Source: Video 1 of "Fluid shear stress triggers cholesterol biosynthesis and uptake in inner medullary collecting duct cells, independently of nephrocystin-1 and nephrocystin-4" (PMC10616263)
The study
The authors culture mouse inner medullary collecting duct cells (mIMCD3) in microfluidic chambers, expose them to fluid shear stress, and test whether the nephronophthisis proteins NPHP1 and NPHP4 take part in sensing flow, by comparing control cells with CRISPR lines depleted for Nphp1 (KD_N1) or Nphp4 (KD_N4).

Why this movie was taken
It belongs to the live calcium imaging of these lines. The file has no descriptive caption; from file order it is probably the control line, but this is unsure. Cells transiently express the cytosolic calcium sensor R-GECO, shown in pseudo-colour: dark blue low, green intermediate, white high calcium signal. Expression differs between cells, so brightness should not be compared from cell to cell. Single panel, 40x objective, 37 °C. A shear of 1 dyn/cm² is applied after about 60 s; a "+ Shear" label appears in the frames. The printed clock runs from 0 to 135 s. No scale bar.

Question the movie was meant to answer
Does cytosolic calcium change when flow is applied, and if so, when and in which cells?

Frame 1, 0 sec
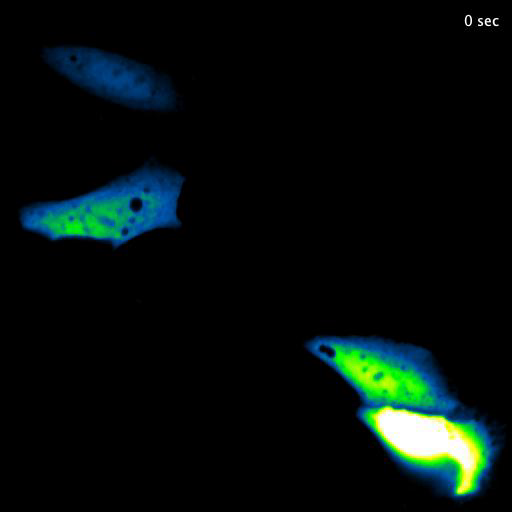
These are kidney collecting duct epithelial cells, which in the body line a tubule and feel urine sliding over their apical surface. They rest with cytosolic calcium near 100 nM because pumps export it or load it into the ER. In other renal epithelia, flow raises calcium through mechanosensitive channels, through released ATP acting on purinergic receptors, and through IP3-driven ER release; how much the primary cilium contributes is debated. NPHP1 and NPHP4 sit at the ciliary transition zone and at cell junctions, so either site could link them to flow sensing. The experiment will apply shear at about 60 s and ask whether R-GECO brightens as it binds calcium.

For now the cells are unstimulated, and this frame gives their baseline. Four cells express the sensor, two of them closely apposed; the dark space between probably holds untransfected neighbours that cannot report. Signal is strongest over the cell bodies and weak at the thin margins, as expected where more cytoplasm lies in the light path, so this is not evidence of a calcium gradient. Round sensor-free holes are probably vacuoles. The brightest cell may simply express more sensor, and its saturated centre would hide a further rise, leaving the three dimmer cells as better reporters.

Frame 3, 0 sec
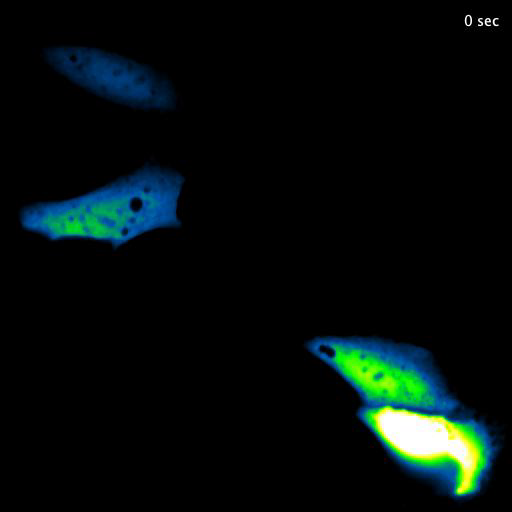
The cells are still at rest, and no calcium event has begun. R-GECO signal is about a tenth lower in all four cells at once, including two that are far from the apposed pair, and it keeps the same distribution within each cell. A spontaneous calcium signal would more likely rise in one cell, or spread from one region of it, because each cell sets its own ER release and pump activity. Pumps in separate cells would hardly clear calcium by the same fraction in under half a second, and ordinary sensor bleaching should not take that much so fast either. A change in illumination as recording starts is the likeliest cause.

The clock still reads 0 s, so shear has not been applied. Cell outlines and vacuoles hold their positions, so cell movement or a focus change is unlikely to explain the drop. The lower level is therefore the better resting baseline, and a flow response would have to stand out as a rise above it.

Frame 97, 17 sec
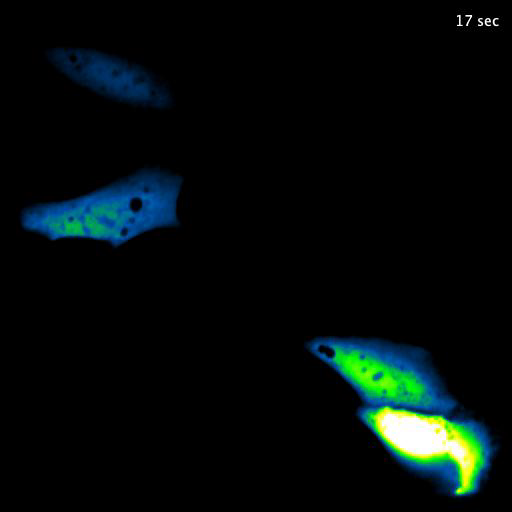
The cells stay at rest for these 17 s, with no sign of a calcium spike or of a wave passing between the apposed pair. Spontaneous ER release usually raises cytosolic calcium for several seconds before pumps clear it, so an event of that kind should have shown, though a very brief or local one could be missed.

R-GECO signal instead falls smoothly by nearly a fifth in the two isolated cells and the dimmer partner, and each cell keeps its internal pattern and its vacuoles in place. This drift is far slower than the one-step drop at the start, so the two probably have different causes. Bleaching is the likeliest here, because separate cells decline together. A shared calcium decline, such as recovery from handling, remains possible, since a single-wavelength sensor cannot separate the two.

The saturated area of the brightest cell has shrunk by about a fifth, exposing small sensor-poor spots at its edge, but most of its body still could not report a rise. Shear has not begun, so this sloping baseline is the reference for any flow response.

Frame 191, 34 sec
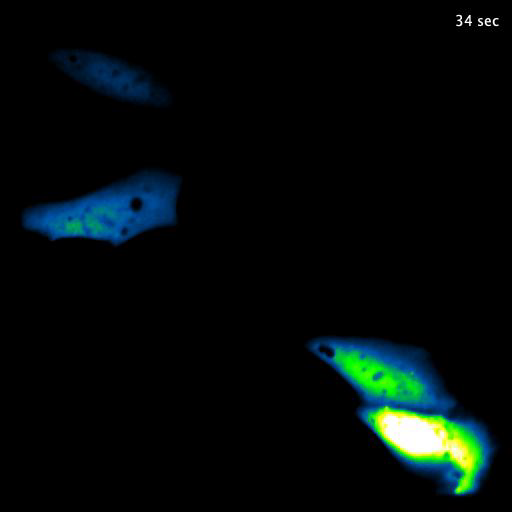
The cells remain at rest through 34 s, still without shear, and no calcium transient starts in any of them or crosses the border of the apposed pair. The R-GECO decline continues gradually and is slowing, with no step or rebound, as bleaching of a limited sensor pool would do. A slow fall in resting calcium is not excluded.

Vacuoles soften most in the larger isolated cell, where even the largest one loses edge sharpness, and slightly in the dimmer partner of the pair. Several cells softening together fits a small drift in focus better than vacuoles moving in each cell, so focus may now contribute a little to the dimming.

In the brightest cell, the curved extension has largely dropped out of saturation, and a sensor-poor patch has opened beside its tip. This local change is probably a vacuole or thinning cytoplasm, as a calcium drop should not stay so sharply confined for seconds. The extension can now report a rise better than the still-saturated cell body.

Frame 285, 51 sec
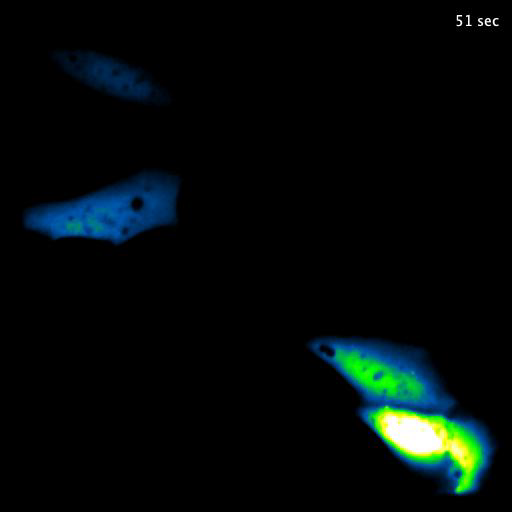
The cells are still at rest at 51 s, about 9 s before shear is due, and none has fired a calcium transient or passed one across the border of the apposed pair. Almost a minute without an event suggests these cells seldom spike spontaneously, so a rise soon after flow starts would be hard to put down to chance, although four cells are a small sample.

R-GECO signal keeps drifting down in all four cells without a step: the perinuclear signal of the larger isolated cell fades, and the saturated core of the brightest cell shrinks a little. Bleaching still explains this best.

The sensor-poor patch beside the brightest cell's extension is now a smaller, rounder, sharper spot, which favours a vacuole over thinning cytoplasm. In the dimmest cell, the vacuole near one tip has blurred further while others remain visible, so local vacuole movement is somewhat likelier than a field-wide focus shift.

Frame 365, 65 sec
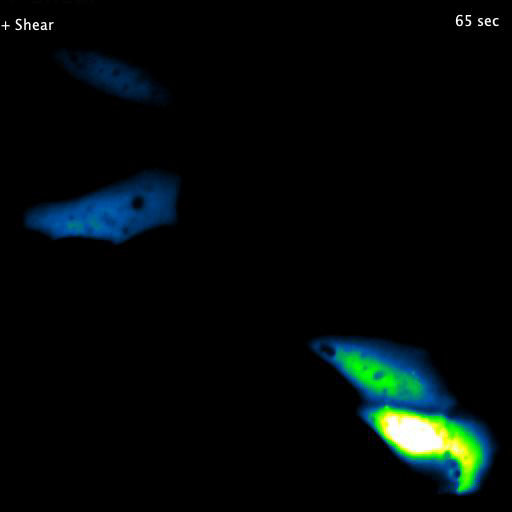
The cells have met flow but not yet answered it: the shear label comes on at about 61 s, and up to 65 s none of the four shows a R-GECO rise above its sloping baseline. The perinuclear signal of the larger isolated cell keeps fading through flow onset, and the apposed pair shows no step or wave. The brightest cell's saturated body still could not report a rise, but its extension could, and shows none.

With at most about 5 s of exposure, this argues against a large, immediate calcium influx through mechanosensitive channels, but a small or ciliary entry could escape a cytosolic sensor. A lag is compatible with slower steps, such as ATP build-up or IP3-driven ER release. The pump may also need time to reach full shear.

The cells keep their outlines, so shear has not visibly deformed or detached them. In the last frame the sensor-free interior of the larger cell's big vacuole begins to fill with light and the dimmest cell gains slightly. A vacuole holds no cytosolic sensor, so this marks a change in focus or stray light rather than in calcium, and flow may only now be reaching the cells.

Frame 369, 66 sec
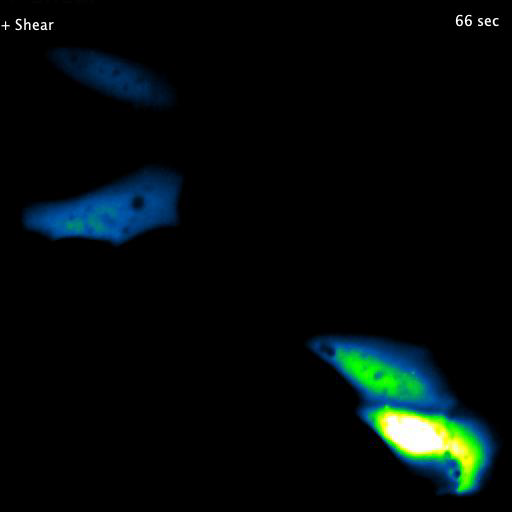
The cells gain signal in a sudden step about 5 s after the shear label, but this is probably an optical effect of flow rather than calcium. Within a second the larger isolated cell and the dimmer partner of the pair brighten by roughly a seventh, and the dimmest cell by about a third. In absolute terms the cells gain similar amounts. Calcium multiplies the signal of whatever sensor a cell holds, so strong expressers should gain most; an equal addition to each cell is what stray or out-of-focus light would give.

The vacuoles support this. The large vacuole of the larger isolated cell, which holds no cytosolic sensor, fills with light about as much as the cytoplasm around it, while its edge and the small vacuoles blur and the cell margins soften. Flow pressure bowing the chamber, or fluid arriving over the cells, would do this. The study's two other recordings of this kind also step up suddenly at flow onset. A small calcium rise beneath the step cannot be excluded. A true response should raise the cytoplasm more than the vacuoles, and bright regions more than dim ones.

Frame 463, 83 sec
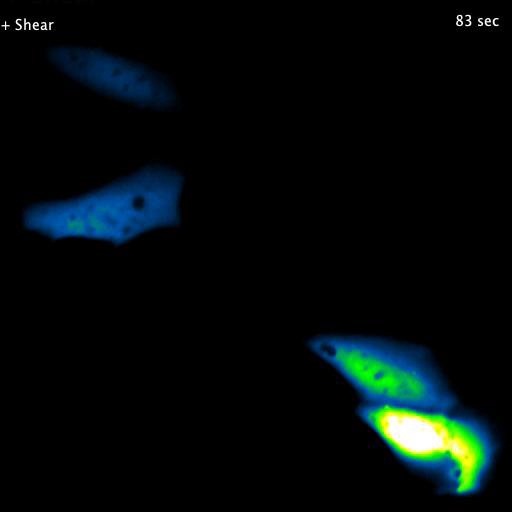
The cells have now had about 20 s of flow without mounting a clear calcium response. The step at 65–66 s finishes within about 2 s, and R-GECO signal then drifts down again at roughly its pre-flow pace in the larger isolated cell, the dimmest cell and the dimmer partner of the pair. All still sit above their 65 s level at 83 s. The brightest cell's extension stays nearly level, and no wave crosses the border of the pair.

The light inside the large vacuole persists too, so the extra signal is still mostly an added offset rather than calcium. Vacuole edges regain only a little sharpness, which fits a lasting change in focus or stray light after flow began.

A large ER release would be expected to flood the whole cell within seconds, so none has probably been triggered in the three unsaturated cells. Slower routes remain open: ATP may still be accumulating, or IP3 may be below the threshold for release. A modest, sustained entry could also be balanced by pumps or hidden by bleaching.

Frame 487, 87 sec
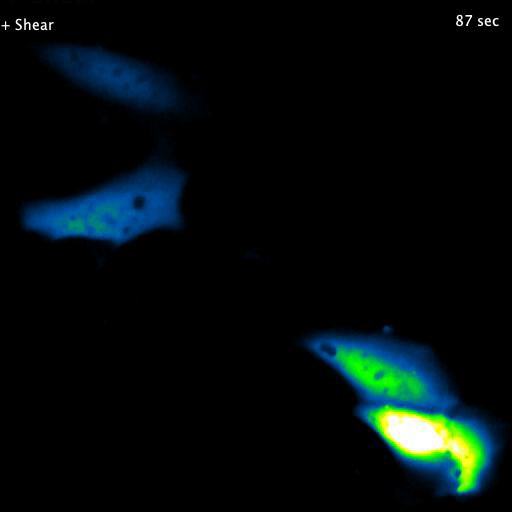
All four cells begin a second, faster rise at about 85 s, roughly 24 s into flow. Over 2 s the larger isolated cell and the dimmer partner of the apposed pair each gain about a seventh, the dimmest cell gains about a quarter, and the brightest cell's extension rises too. Faint, wider margins and a weak process from the larger isolated cell toward its neighbour emerge.

So far the rise looks mainly like added light. The cells start together and gain similar amounts whatever their expression, and the sensor-free interior of the large vacuole brightens nearly as much as the cytoplasm around it. A shared offset would also lift thin margins and the process above the detection limit. This repeats the 66 s step more gradually, so flow or focus may be disturbing the view again.

Calcium may be starting beneath it: in the brightest cell the gain begins to scale with sensor signal, as it should when calcium binds. No wave crosses the border of the pair. A gain that keeps growing in cell centres more than in the vacuole would favour calcium.

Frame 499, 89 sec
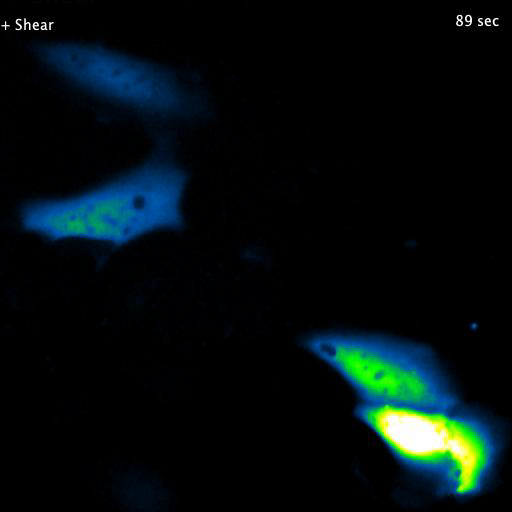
A genuine calcium rise now probably begins about 27 s into flow. R-GECO signal around the nucleus of the larger isolated cell has gained about a sixth in 2 s, and from about 88 s its centre pulls away from its thinner regions. Added light would lift both equally, whereas calcium brightens each region in proportion to its sensor. The brightest cell's margin and extension behave the same way. The dimmer cell of the pair gains about a tenth, still mostly as offset. No front crosses a cell or the pair's border. A gradual climb fits calcium entry or early IP3-driven release better than an explosive ER discharge.

Added light is still growing as well: the large vacuole keeps filling, faint signal appears between the cells, and the process toward the neighbour becomes clearer. This explains most of the dimmest cell's gain. Some faint patches may be weakly expressing neighbours crossing the detection limit.

A speck drifting past the pair shows that fluid is moving over the cells.

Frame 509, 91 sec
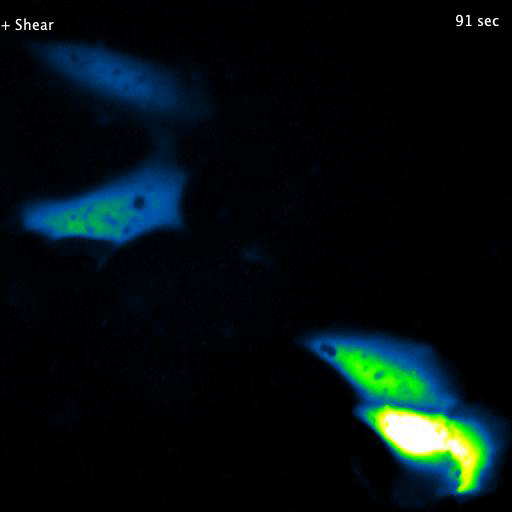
The calcium rise is now spreading to most of the readable cytoplasm, about 30 s into flow. R-GECO signal around the nucleus of the larger isolated cell climbs by more than a tenth in 2 s and extends past its large vacuole. The dimmer cell of the apposed pair, well within range, climbs as fast, and the brightest cell's extension gains more saturated area. In each, bright regions gain more than dim ones, so cytosolic calcium is the likeliest source. No wave crosses the pair's border; flow-driven entry in each cell, or ATP in the medium acting on all of them, would need none.

A faint haze lifts the cell-free field, and the vacuole interior keeps filling, so part of the gain is still added light. The dimmest cell's rise is mostly of this kind.

One faint, rounded signal far from the cells vanishes within about a second, so it was probably drifting material rather than a responding neighbour. The speck passing the pair covers only a fraction of a cell length in over a second before leaving. A free particle under 1 dyn/cm² should move far faster, so it was probably dragging along the cell surface, and it cannot confirm the full shear.

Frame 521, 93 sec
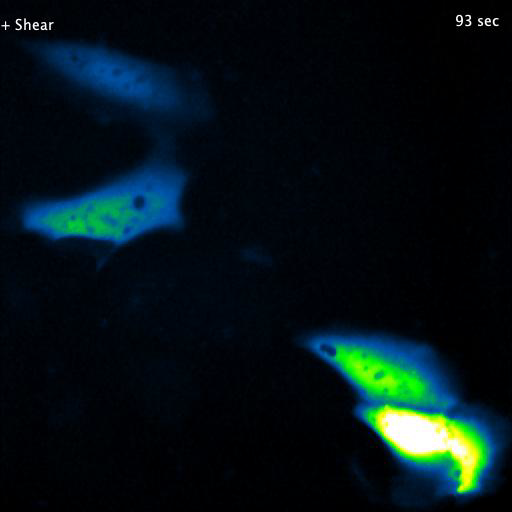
Cytosolic calcium keeps climbing about 32 s into flow, in the apposed pair as well as in the larger isolated cell. R-GECO signal gains about a seventh in 2 s both around the nucleus of the larger cell and in the dimmer partner, and the brightest cell's unsaturated margin and extension rise too. The rise is nearly even along each cell, with no front from one end and no wave across the pair's border. Entry outpacing the pumps, or IP3-driven release acting throughout the cell, could produce this; a regenerative ER discharge would probably be faster.

The larger cell now gives the clearest evidence for calcium: cytoplasm around its large vacuole gains more than the vacuole's interior does. Added light should raise both alike, and blurring would reduce the difference. A growing haze in the cell-free field still contributes. In the dimmest cell it accounts for most of the gain, although a small calcium rise has probably begun there too.

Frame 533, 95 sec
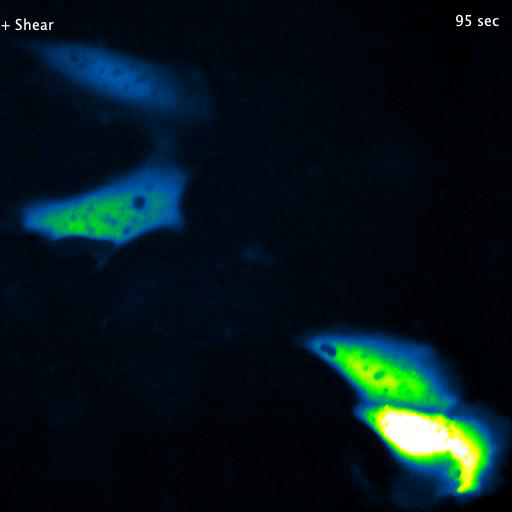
All four cells are now in a substantial rise, about 34 s into flow. R-GECO signal climbs by over a tenth in 2 s around the nucleus of the larger isolated cell and by about a seventh in the dimmer partner of the pair; the brightest cell's saturated area widens into its extension. The larger cell has almost doubled since 83 s. The increase fills each cell evenly, without the front expected if release began at one end and spread.

Bright regions gain in proportion to their sensor, and cytoplasm stands out more strongly against the large vacuole, which neither added light nor blurring would do. Flow-driven entry in each cell, or ATP building up in the medium and acting on all of them, fits a parallel rise without a wave between neighbours. In collecting duct tubules, higher flow raises calcium about twofold through ATP-releasing connexin 30 hemichannels (PMC3797415), but nothing here tests that route.

The cell-free field is still brightening, so a changing background adds to every cell, and most to the dimmest one, where the calcium part is smaller and less certain.

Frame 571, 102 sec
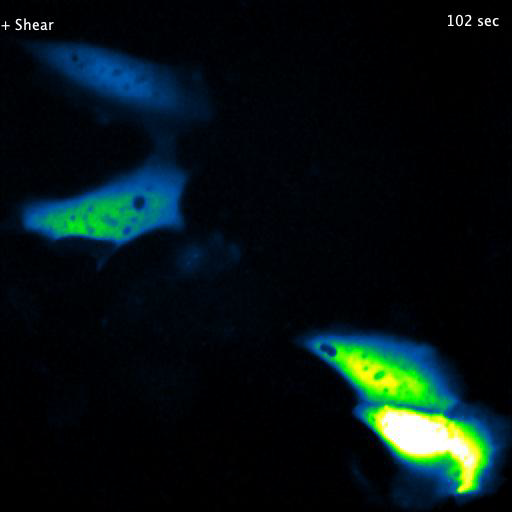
The calcium response peaks in this interval, about 37 to 41 s into flow. The larger isolated cell reaches about twice its 83 s signal by 98 s. The dimmer cell of the apposed pair reaches the same gain and tops out near 101 s, a few seconds later; the brightest cell's extension also peaks near 101 s. Both the larger cell and the dimmer partner now exceed their signal at the start of the recording, despite bleaching. No front crosses a cell or the pair's border, so entry in each cell, or ATP acting on all, fits better than a wave passed between them.

The haze between cells fades from 98 s, and the larger isolated cell slips back with it. The contrast inside that cell holds, so most of the slip is lost haze and calcium is still near its peak. The dimmest cell's gain was largely haze.

The later peak in the dimmer partner also argues against a simple change in lamp intensity, which would scale every cell together. A cluster of faint round bodies settles beside the larger isolated cell at about 101 s, probably carried in by the flow.

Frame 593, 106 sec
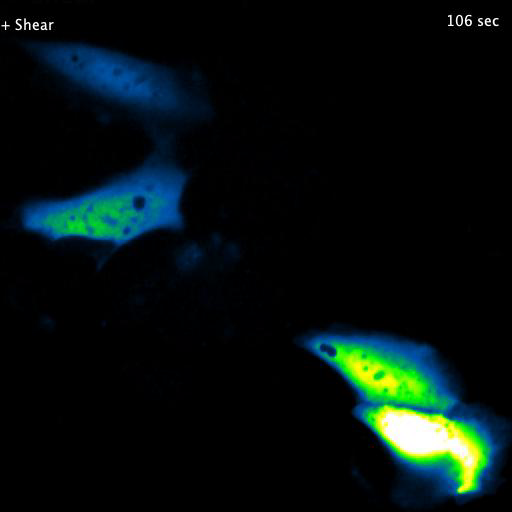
The response has reached its plateau and begins to turn down about 45 s into flow. The larger isolated cell leads: R-GECO signal around its nucleus falls by about a tenth over these 4 s, its process toward the neighbour fades, and the contrast within the cell starts to shrink, so pumps now outpace entry. The dimmer cell of the apposed pair holds close to its maximum, losing only a few percent. The brighter partner's saturated area recedes slightly, and sensor-poor spots reappear where its body meets the extension. No wave crosses their border.

Haze explains part of the loss, because the cell-free field darkens and the light inside the large vacuole drains over the same seconds. It does not explain why the cells differ: the dimmer partner keeps its gain while the larger cell loses some. Different clearance or entry in each cell would do this. Vacuole edges sharpen slightly, so focus is improving rather than blurring the signal away. No self-amplifying ER release has followed the rise, which stays slow and rounded.

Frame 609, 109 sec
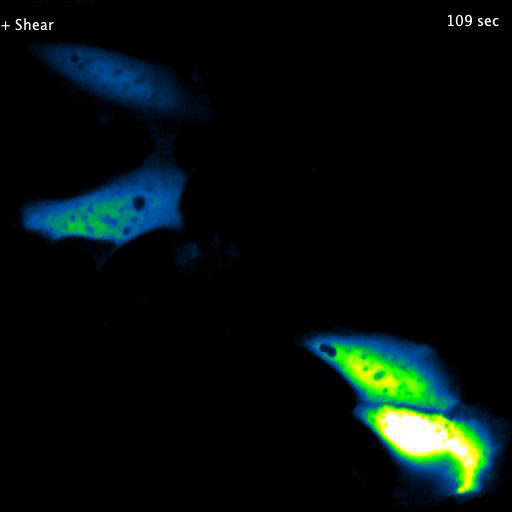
The cells are now clearing the calcium they gained, about 48 s into flow. R-GECO signal around the nucleus of the larger isolated cell drops by over a tenth in 3 s, its process toward the neighbour thins out, and the dimmest cell fades as fast. The dimmer cell of the apposed pair has joined in, more slowly, and the brightest cell's extension weakens slightly. No wave of decline crosses the pair's border.

The fall is now about 5% per second in the isolated cells, several times the pre-flow drift, so bleaching alone cannot account for it. Export and ER uptake overtaking a waning calcium entry is the likeliest explanation. Fading haze adds to the loss: faint patches beside the larger cell darken and the large vacuole empties of light. But the contrast between thick and thin cytoplasm in the larger cell also shrinks, which a fading offset would leave unchanged. Vacuoles stay in place and sharpen slightly. Flow is still labelled as on, so the response is declining during continued stimulation.

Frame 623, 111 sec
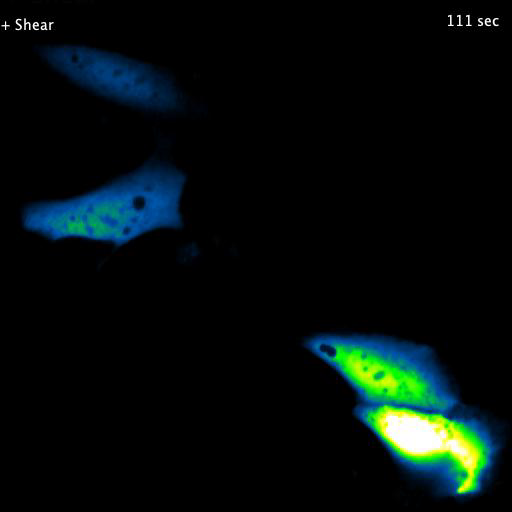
All four cells are now well into recovery about 51 s into flow. R-GECO signal around the nucleus of the larger isolated cell falls by about a sixth in under 3 s, its process toward the neighbour almost disappears, and the margin of the dimmest cell recedes. The dimmer partner of the apposed pair loses about an eighth, and the brighter partner's saturated area shrinks, including into its extension.

This is the steepest loss so far, about 6% per second in the isolated cells, far faster than the pre-flow bleaching. The larger cell has already lost more than half of its gain, while the dimmer partner trails by several seconds, just as it peaked later. A drop in illumination should dim every cell by the same fraction at the same time, so pumps clearing calcium from each cell separately fit better. Fading haze still contributes, because faint patches outside the cells and the light in the vacuoles decline too. Vacuoles keep their shapes and positions and grow sharper, so blurring does not explain the loss.

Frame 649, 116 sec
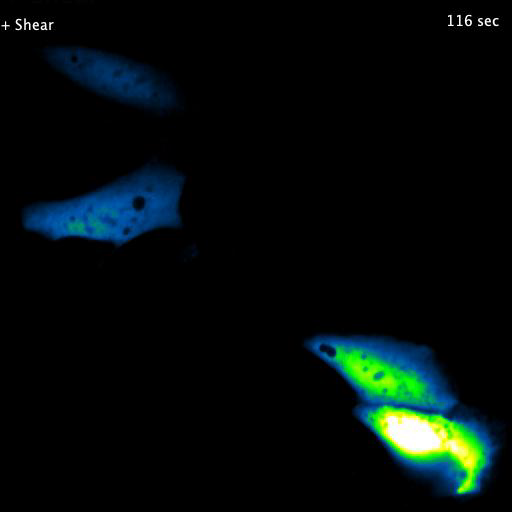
The cells are nearing the end of the calcium response about 55 s into flow. In the larger isolated cell, the stronger perinuclear signal fades by a further fifth until only patches remain, probably where the cytoplasm is thickest, and the contrast within that cell is back to its value before the rise. The dimmest cell weakens as well. The dimmer partner of the apposed pair has lost much of its central peak but still holds part of its gain, so it continues to trail; its neighbour's saturated area contracts. No wave crosses their border.

The fall is slowing in the two isolated cells, as expected when pumps bring calcium back toward rest. A steady bleach would not slow this way after such a steep drop, and a fading offset would not lower the contrast in every cell. The haze around the cells has almost gone, and vacuoles stay sharp and in place. Flow is still labelled as on, so the response has been transient: entry or release has waned, or pumps have caught up.

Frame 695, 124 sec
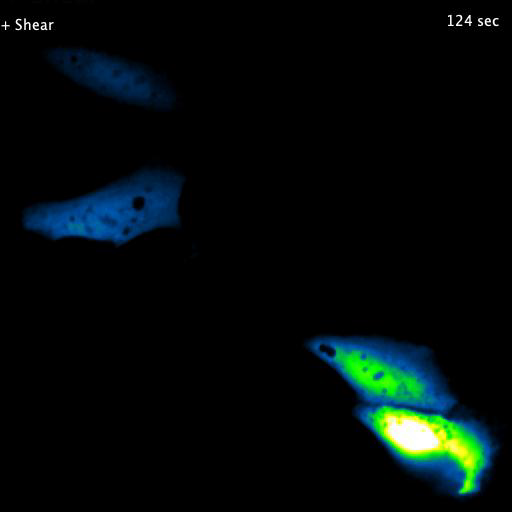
The cells have now spent about a minute under flow and have almost completed one slow calcium rise and fall. Perinuclear patches in the larger isolated cell shrink to one faint remnant, the dimmest cell fades, and the dimmer partner of the apposed pair loses the last of its central peak. The brightest cell's extension drops out of saturation and its core contracts, with no wave across the pair's border.

The decline is easing toward 1–2% per second, so the fast clearance is ending and bleaching makes up a growing share. The larger cell is slightly below its level before the rise, as continued bleaching over near-resting calcium would leave it, while the dimmer partner is only now coming down to its own. Vacuoles stay sharp and fixed.

No second rise follows although flow continues, so the pathway may adapt, or the stores or released ATP may be used up. A route with a delay, such as ATP build-up or IP3-driven ER release, fits the timing better than an immediate channel response. The uncertain line identity prevents linking this to NPHP1 or NPHP4.

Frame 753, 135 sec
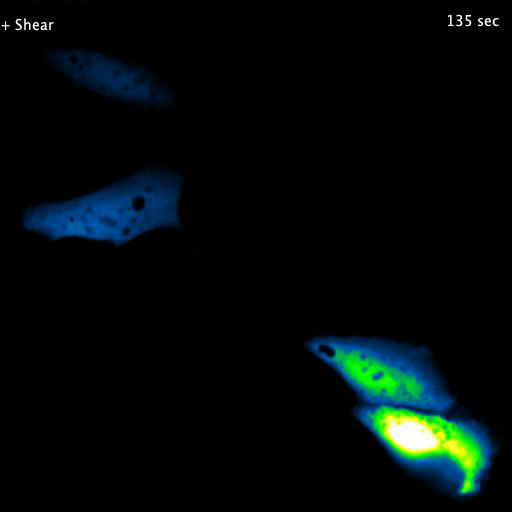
The cells end the recording about 74 s into flow close to rest again, still losing R-GECO signal slowly and together. The last stronger perinuclear patch in the larger isolated cell fades into its surroundings, the dimmest cell weakens, and in the apposed pair the dimmer partner's central signal and the brighter partner's saturated core both shrink slightly. No wave crosses their border. Vacuoles and outlines stay fixed, so the cells tolerate the flow without visible retraction or detachment.

The loss has slowed to about 1% per second or less, comparable to the pre-flow drift, which fits bleaching over near-resting calcium with perhaps a little clearance left. No second response has appeared.

The movie therefore shows one slow, transient calcium rise after flow, roughly doubling the signal in the larger isolated cell and the dimmer partner, and weaker or harder to measure in the other two. Changing haze and focus inflate it, and ciliary calcium is not resolved, so it cannot show where the signal began. Without a no-flow recording, flow remains the probable rather than proven cause.

